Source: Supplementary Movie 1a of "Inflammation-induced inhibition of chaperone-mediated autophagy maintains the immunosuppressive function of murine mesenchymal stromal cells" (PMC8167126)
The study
The authors alter chaperone-mediated autophagy in mouse bone marrow mesenchymal stromal cells (MSCs), mainly by knocking down or overexpressing its lysosomal receptor LAMP-2A, and test how the MSCs act on T cells in culture and in mouse models of liver inflammation.

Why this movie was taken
It is the control of a pair. MSCs carrying a scrambled shRNA (SCR-MSCs) were pretreated with mitomycin C, which stops them dividing, and cocultured with mouse splenocytes in the presence of anti-CD3/CD28 antibodies, which activate T cells. The partner movie (1b) uses LAMP-2A knockdown MSCs. One panel, greyscale transmitted light, no fluorescent marker; no label says which cell is which. Operetta high-content imaging system; the legend says one image every 30 min within 12 h of starting the coculture. The file holds about 40 distinct frames, more than that schedule gives, so the exact time per frame is uncertain. No clock or scale bar is visible.

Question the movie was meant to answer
How do splenocytes move and position themselves relative to control MSCs during the first hours of coculture?

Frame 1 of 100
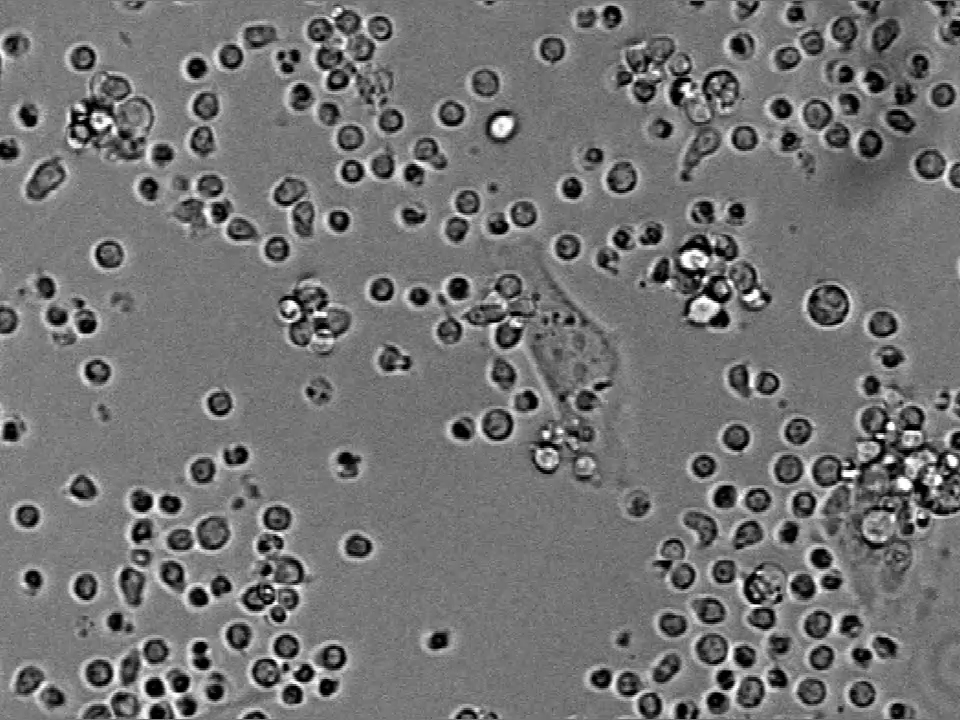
Two cell populations share this dish: mouse MSCs, which adhere and spread, and splenocytes, a mix of T cells, B cells and myeloid cells that settle loosely around them. The large, thin, granular cell near the centre is almost certainly an MSC, its flatness reflecting strong adhesion; a second probably lies beneath the dense cluster near the right edge. Mitomycin C has blocked MSC division, but such cells can still secrete and signal.

Anti-CD3/CD28 supplies T cells with receptor and costimulatory signals. In other work on mouse MSCs, IFN-γ and TNF from activated T cells induce MSCs to release chemokines and make nitric oxide through iNOS. Chemokines draw T cells close, and short-lived nitric oxide suppresses them locally, so position matters. These control MSCs retain LAMP-2A, providing the baseline for asking whether chaperone-mediated autophagy alters that recruitment.

At this point most splenocytes are rounded and dispersed. Several touch the central MSC's margin, but others form clusters with no visible MSC beneath, so contact could reflect chance settling or splenocyte–splenocyte adhesion. A few are elongated or tailed, suggesting motility has begun, while small, dark, condensed cells may be dying. One frame cannot show attraction; that requires following their movement.

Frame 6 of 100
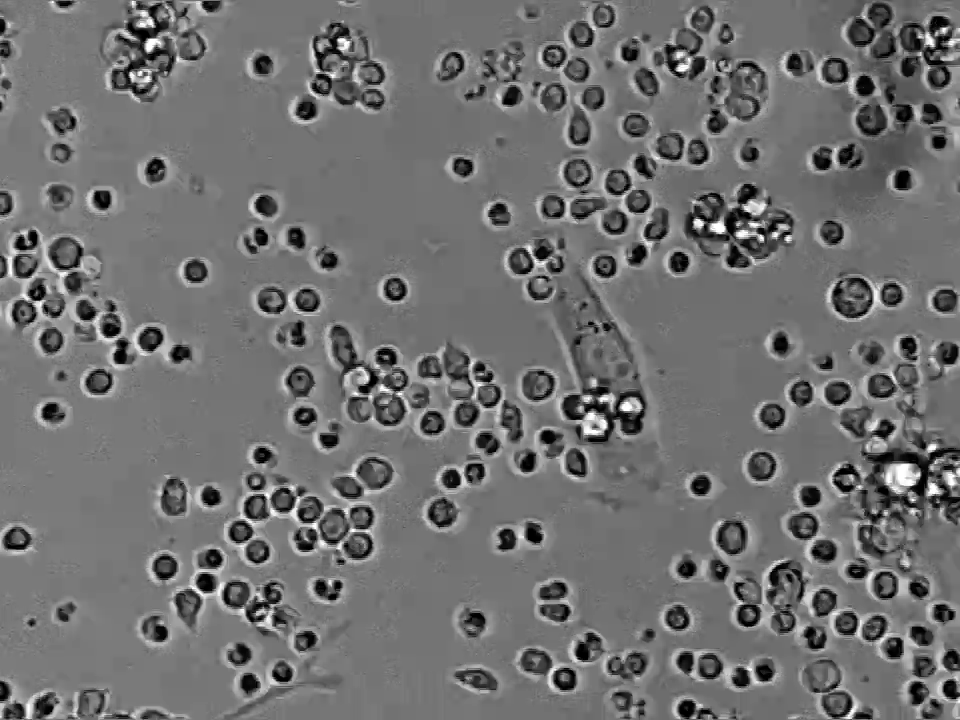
The splenocytes are rearranging much faster than the MSCs. Between two successive recorded images, most loose cells changed neighbours, while the central MSC and the crowded one near the right edge stayed nearly in place, as expected for cells held by adhesions. In other work, activated human T cells crawl on ICAM-1 at about 5 µm/min [PMC3428288], so half an hour between images would be enough for a lymphocyte to cross many cell widths. Splenocytes now form a loose band leading up to the central MSC's flank. Bright, tightly packed cells still sit at its lower end, where a similar group lay at the start. This fits early recruitment or retention, but individual paths cannot be followed across so large a jump. Crawling, passive drift of weakly attached cells and chance collisions all remain possible, and compact clusters also persist away from any visible MSC.

The central MSC has narrowed and its edges are better defined, probably because actomyosin contraction drew in its thin margins. Contact with splenocytes need not be the cause, since MSCs reshape as they crawl. A thin process now visible at the lower border of the field may belong to another MSC.

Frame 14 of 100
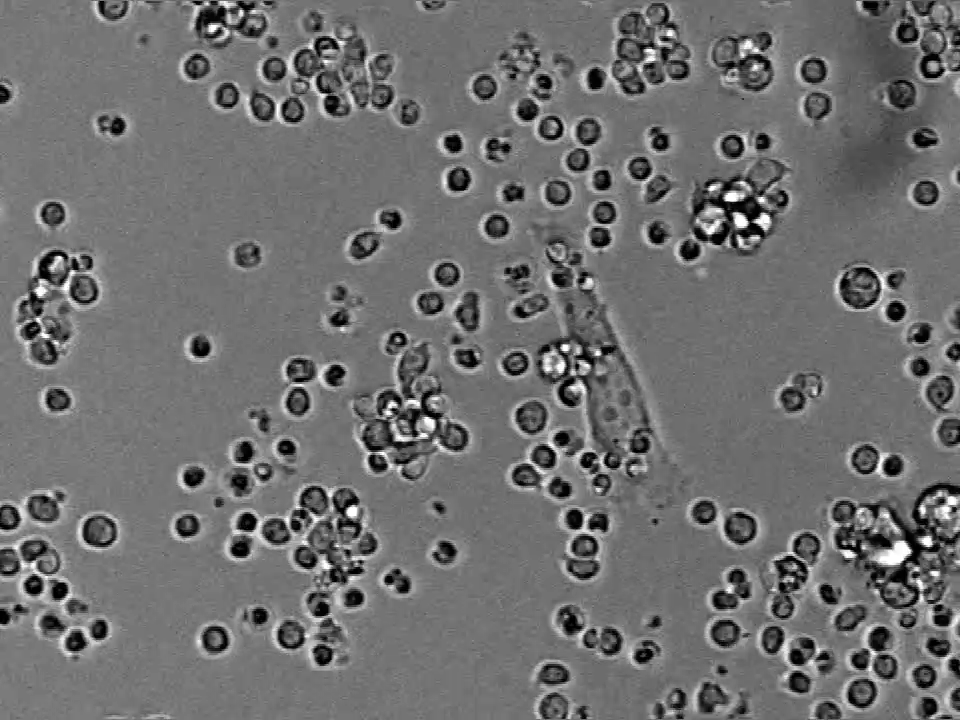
Splenocytes are now gathering mainly onto one another, with the central MSC as only one of several collection points. The loose band that led to its flank has split: part has condensed into a compact rosette several cell widths away, with no MSC visible beneath, while other cells line the MSC's lower flank on the same side. Groups farther off have also tightened, leaving emptier ground between them. In other work, blocking LFA-1 or ICAM-1 reduces clustering of activated mouse T cells [PMC6143661], so that adhesion probably contributes here.

The MSC's opposite flank remains almost bare, so any attraction is not drawing cells evenly around it. The bright cells over its lower end are gone, and a similar group sits midway up its flank; they may have crawled there or been replaced. The MSC keeps its overall place, but its nucleus has slid about two splenocyte widths toward the lower end and now lies below the bright group instead of above it. Part of the change in where cells sit on the MSC therefore comes from the MSC itself. A large round cell nearby barely moves, which argues against uniform drift of the whole population. The thin process at the lower border has disappeared, probably by retraction.

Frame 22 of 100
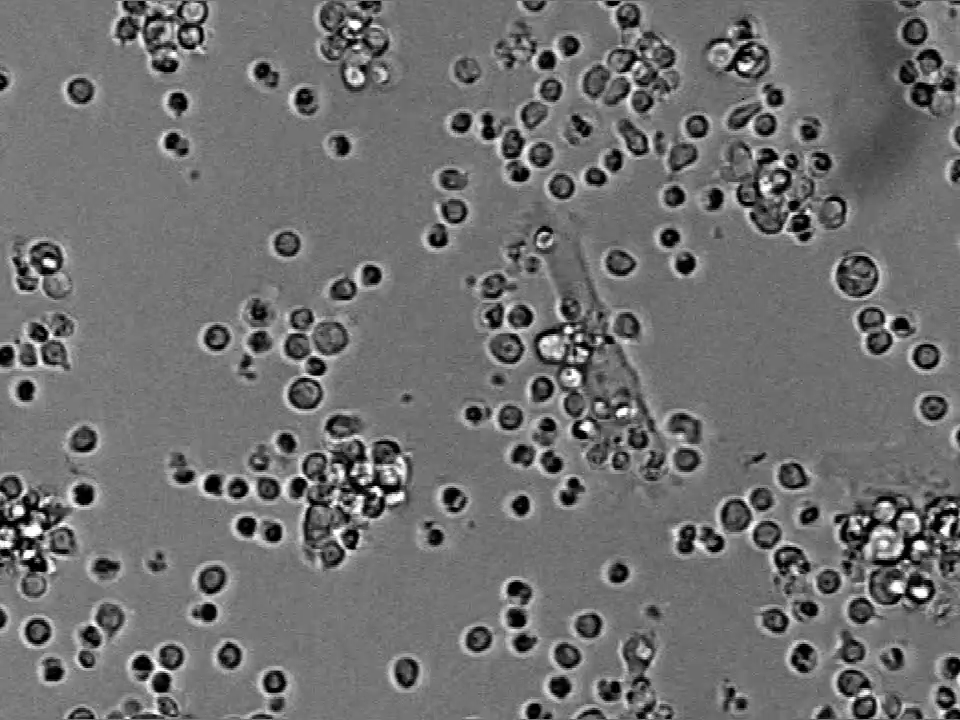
Splenocytes are now fusing their small aggregates into larger ones while the central MSC holds on to some of its partners. The rosette beside it and the looser group farther away have been replaced by one compact cluster lying between their former positions, so they probably merged through crawling and LFA-1-type adhesion. Loose cells at the far left have also packed together. These contacts remain reversible: the tight cluster above and to the right of the MSC has loosened.

The bright group midway along the MSC's flank has stayed put, which suggests retention by adhesion, although individual cells could have been exchanged. More splenocytes crowd its lower end, and a few now touch the previously bare flank, but contact remains lopsided. The MSC's thin lower margin has drawn back, probably by contraction. A granular sheet now extends from beneath the right-edge cluster, strengthening the earlier inference that an MSC lies there and that some large clusters are MSC-centred.

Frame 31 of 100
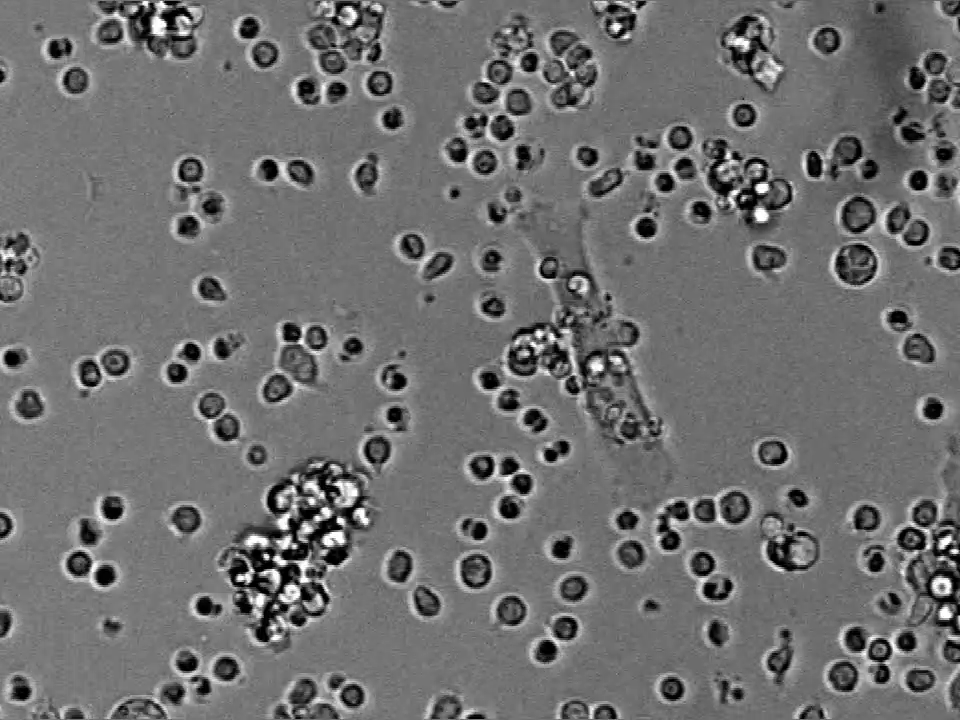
Splenocyte aggregation is now outpacing recruitment to the central MSC. The compact cluster on its left has become a much larger, two-lobed mass, while the cluster at the left edge has disappeared. The two have probably joined, with the lobes marking an incomplete merger, although the edge cluster could instead have left the field. No MSC is visible beneath the mass, so adhesion among activated splenocytes is the simpler explanation; chemokines made within it may also contribute.

The central MSC keeps fewer partners. The group midway along its flank has rounded into a tight rosette still touching it, but the crowd at its lower end has thinned and a loose trail of cells lies off the flank, so many contacts were transient. The MSC has spread thin margins at both ends, reversing its earlier narrowing and probably reflecting renewed actin-driven protrusion.

The right-edge cluster has shifted outward and the granular sheet is no longer visible there; its MSC may have retracted or crawled away. The large round cell nearby has hardly moved, again arguing against uniform drift.

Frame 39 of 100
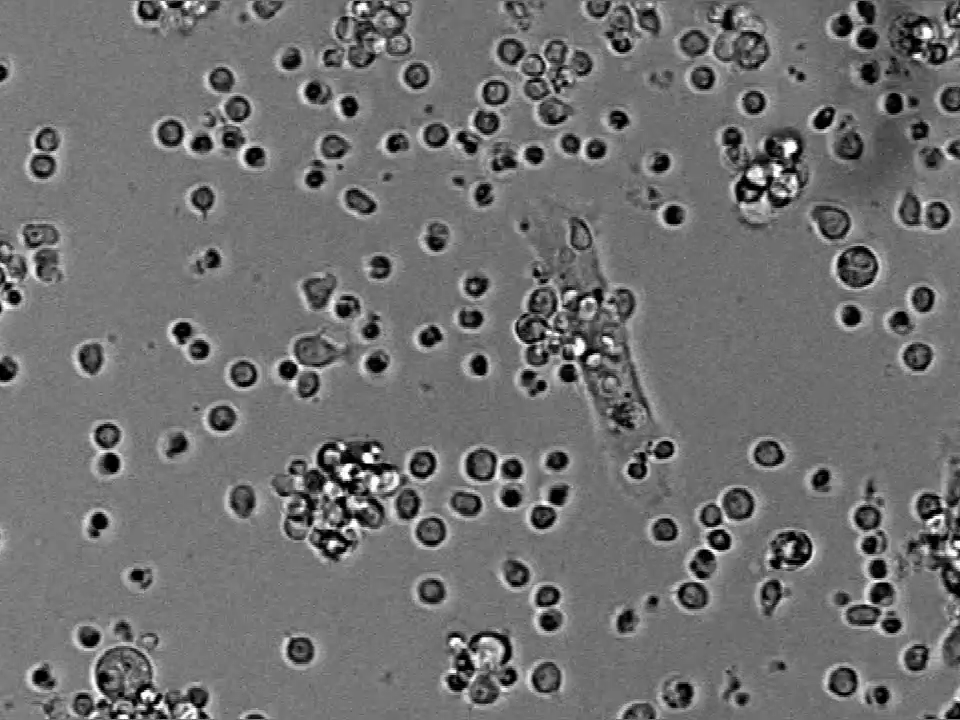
The splenocytes' largest aggregate has proved unstable: within one recorded interval, the two-lobed mass beside the central MSC has shrunk by more than a third to a single-lobed cluster near its former upper lobe. What remains covers about as much ground as the compact cluster did before the mass formed, so the lower lobe may have peeled away whole instead of losing cells one by one. LFA-1-type contacts can be released as lymphocytes crawl, which would allow either. New groups near the lower border may include some of the lost cells, but their paths cannot be traced.

The central MSC, by contrast, keeps its partners. The rosette on its flank has opened out, and rounded cells now lie against and over its middle, while the trail off that flank has dispersed. A single cell still sits on the opposite flank near the spot where one sat in the two previous recorded images. This suggests local retention by adhesion, perhaps aided by chemokines, more than long-range attraction. A flattened, elongated cell overlaps the MSC's upper end; it could be crawling over or beneath it, which this view cannot distinguish.

Left of the MSC, a large splenocyte extends a veil-like process while small cells still touch it, possibly a myeloid cell.

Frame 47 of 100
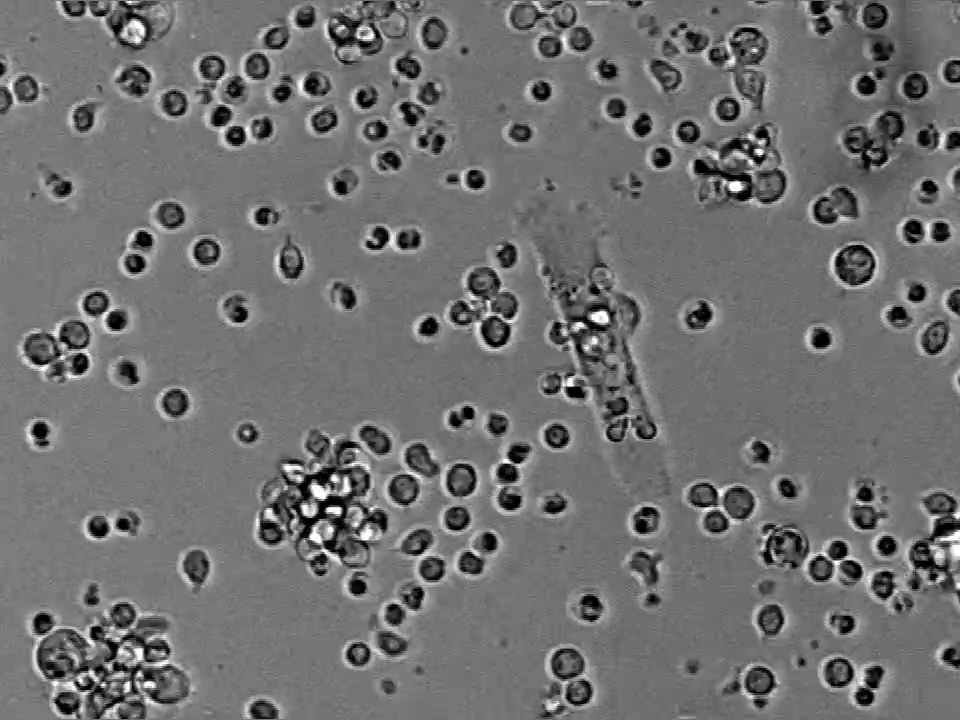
The splenocytes now separate into stable and labile contacts, and the central MSC shows both. Rounded cells still sit against or over its middle, and small dark cells have appeared over its lower body. Most of the flank group is gone, however, and a similar group of about five cells lies just off the MSC, probably having detached together because its members grip one another more firmly than the MSC. That qualifies my previous statement that the MSC was keeping its partners. The cells over its body may be held by adhesion or may be tucked beneath it, which this view cannot resolve. The flattened cell at its upper end has left.

The aggregate to the left has held its place and stayed compact, so its earlier loss of cells has not continued. Loose cells, some elongated, form a crescent on its MSC-facing side; whether they are arriving or leaving is unclear. The lower-left cluster, with its very large, possibly myeloid cells, occupies more of the field, while the small lower-border rosette has dispersed or moved away.

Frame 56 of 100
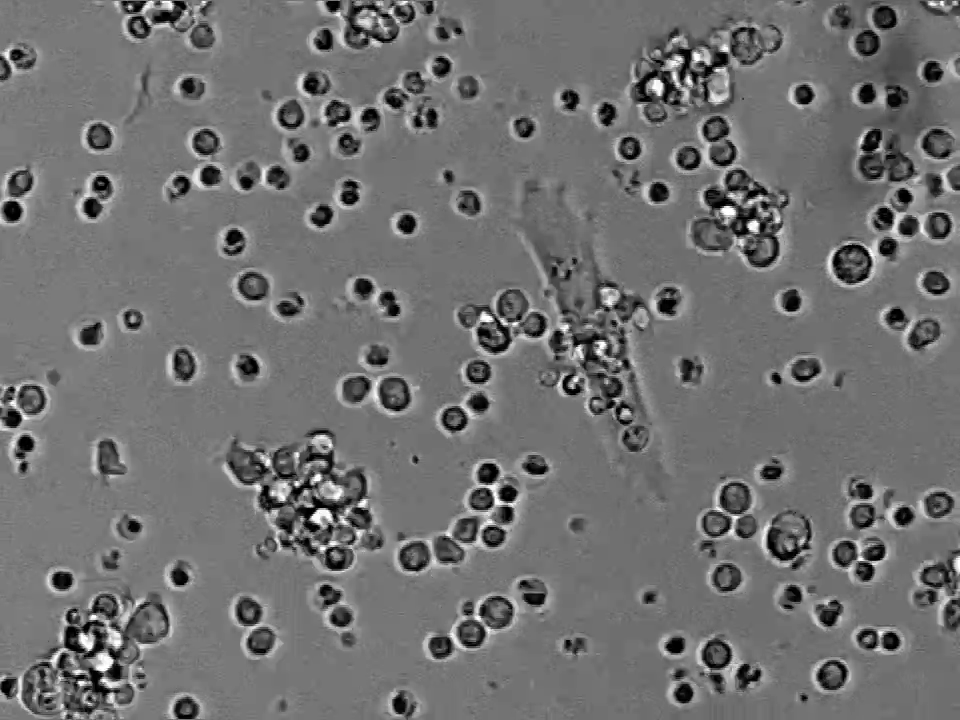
The central MSC is holding and gaining splenocyte contacts again, and it is reorganising itself as it does so. Cells now crowd both sides of its middle, including the flank that was long almost bare, and rounded cells remain along its lower body. The small group just off its other flank now nearly bridges to it through one or two intervening cells, so that contact is labile. Chemokines from the MSC could contribute, but local crawling and sticky retention would look the same.

The MSC keeps its overall place, but its thin upper end reaches farther and part of its nucleus now shows above the splenocyte-covered middle. When last clearly seen, before cells covered that stretch, the nucleus lay below it. The nucleus has therefore passed the contact zone, probably as the MSC polarises or migrates along its axis, while the contact zone stayed where it was. That suggests the splenocytes are not simply stuck over the nucleus.

Splenocyte-only aggregation also continues. The left aggregate persists with a large, possibly myeloid cell at its edge, while the loose crescent beside it has thinned to a chain set apart by a gap. Some crescent cells may have joined the aggregate, but others clearly did not. Two compact clusters now lie above and to the right of the MSC where one dominated before, so it remains one collection point among several.

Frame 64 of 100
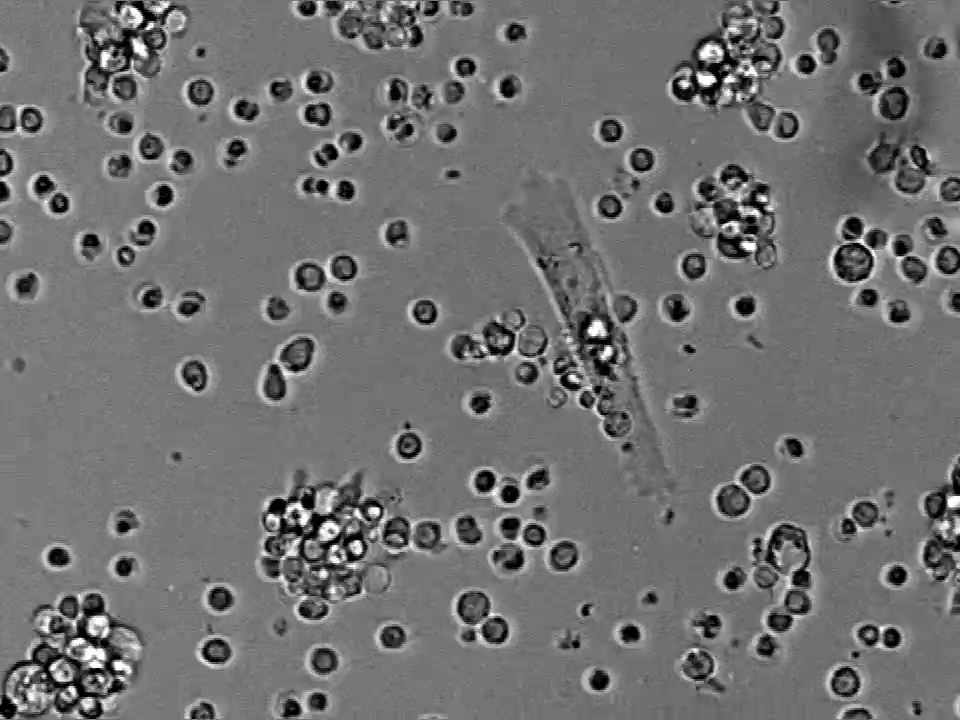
The central MSC has lost much of the contact it had just gained. Its recently crowded flank is almost bare again, with one pale round cell near the middle, so that gain was transient. On the opposite flank a row of small cells still lines its lower half, the nearby group still almost reaches its margin, and a few bright cells remain over its middle. Retention is therefore selective, perhaps because individual splenocytes differ in adhesion or activation, or because the MSC's surface is uneven.

The splenocyte aggregates are tightening and moving as units. The left one has rounded up and shifted one to two cell widths, and the loose chain beside it now touches it, closing the earlier gap; the large, possibly myeloid cell at its edge is no longer distinguishable. Clusters elsewhere shift in different directions while the MSC and the large round cell stay put, which argues against uniform drift. Crawling and traction between LFA-1-bound cells could produce this compaction, without any signal from the MSC.

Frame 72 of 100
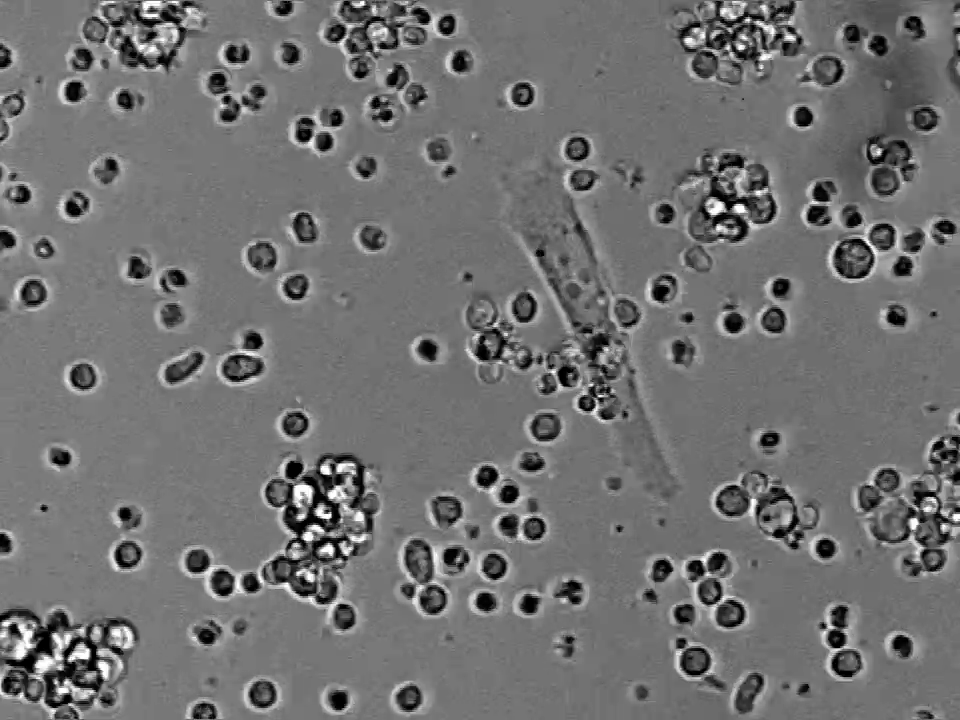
The central MSC is concentrating its remaining splenocyte contacts at its middle. The row along its lower flank has shortened, while small cells cluster closely at and over mid-body and now bridge to the nearby group. The pale round cell on the other flank appears to have stayed. A locally sticky stretch of MSC surface could explain this, as could splenocytes gripping one another around a few anchored cells; some of the small, irregular bodies may be dying.

The left aggregate has narrowed and lengthened, and its chain on the MSC-facing side has come away, so the link I described last time was transient. Another chain now trails from its far side, which argues against steady traffic toward the MSC. Several isolated splenocytes are elongated, consistent with crawling. Near the right edge, cells have gathered around large, possibly myeloid cells, so splenocyte-only assembly continues alongside MSC contact.

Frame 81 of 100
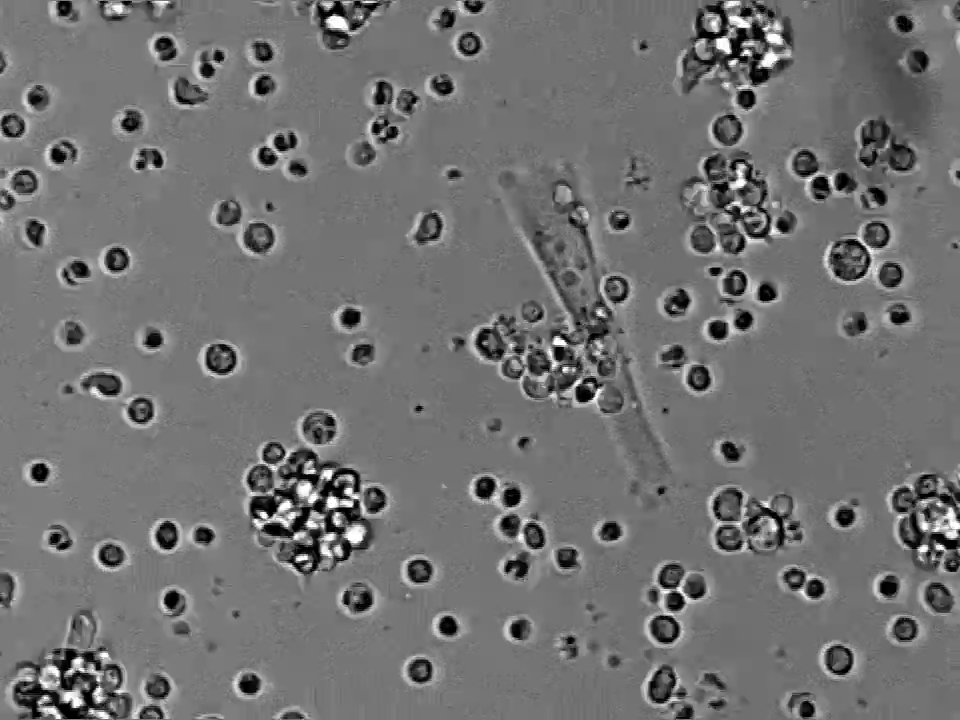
The central MSC has become the anchor of a compact splenocyte cluster. The group beside it and the cells at its mid-body now form one continuous mass on the same flank, while the MSC has hardly moved, so the splenocytes closed the gap. This supports local adhesion around cells already held there. LFA-1-type binding between splenocytes probably helps, and MSC chemokines could add to it, but the merger cannot separate the two. The lower flank is almost bare, whereas two small cells now lie over the upper end and a pale round cell remains opposite the cluster, so contact is still uneven.

Compaction is just as strong away from the MSC. The left aggregate has rounded from its lengthened shape, and its trailing chain has broken away or been partly absorbed. The upper-right cluster has tightened too, with a spread cell at its edge, while the one just below it looks looser.

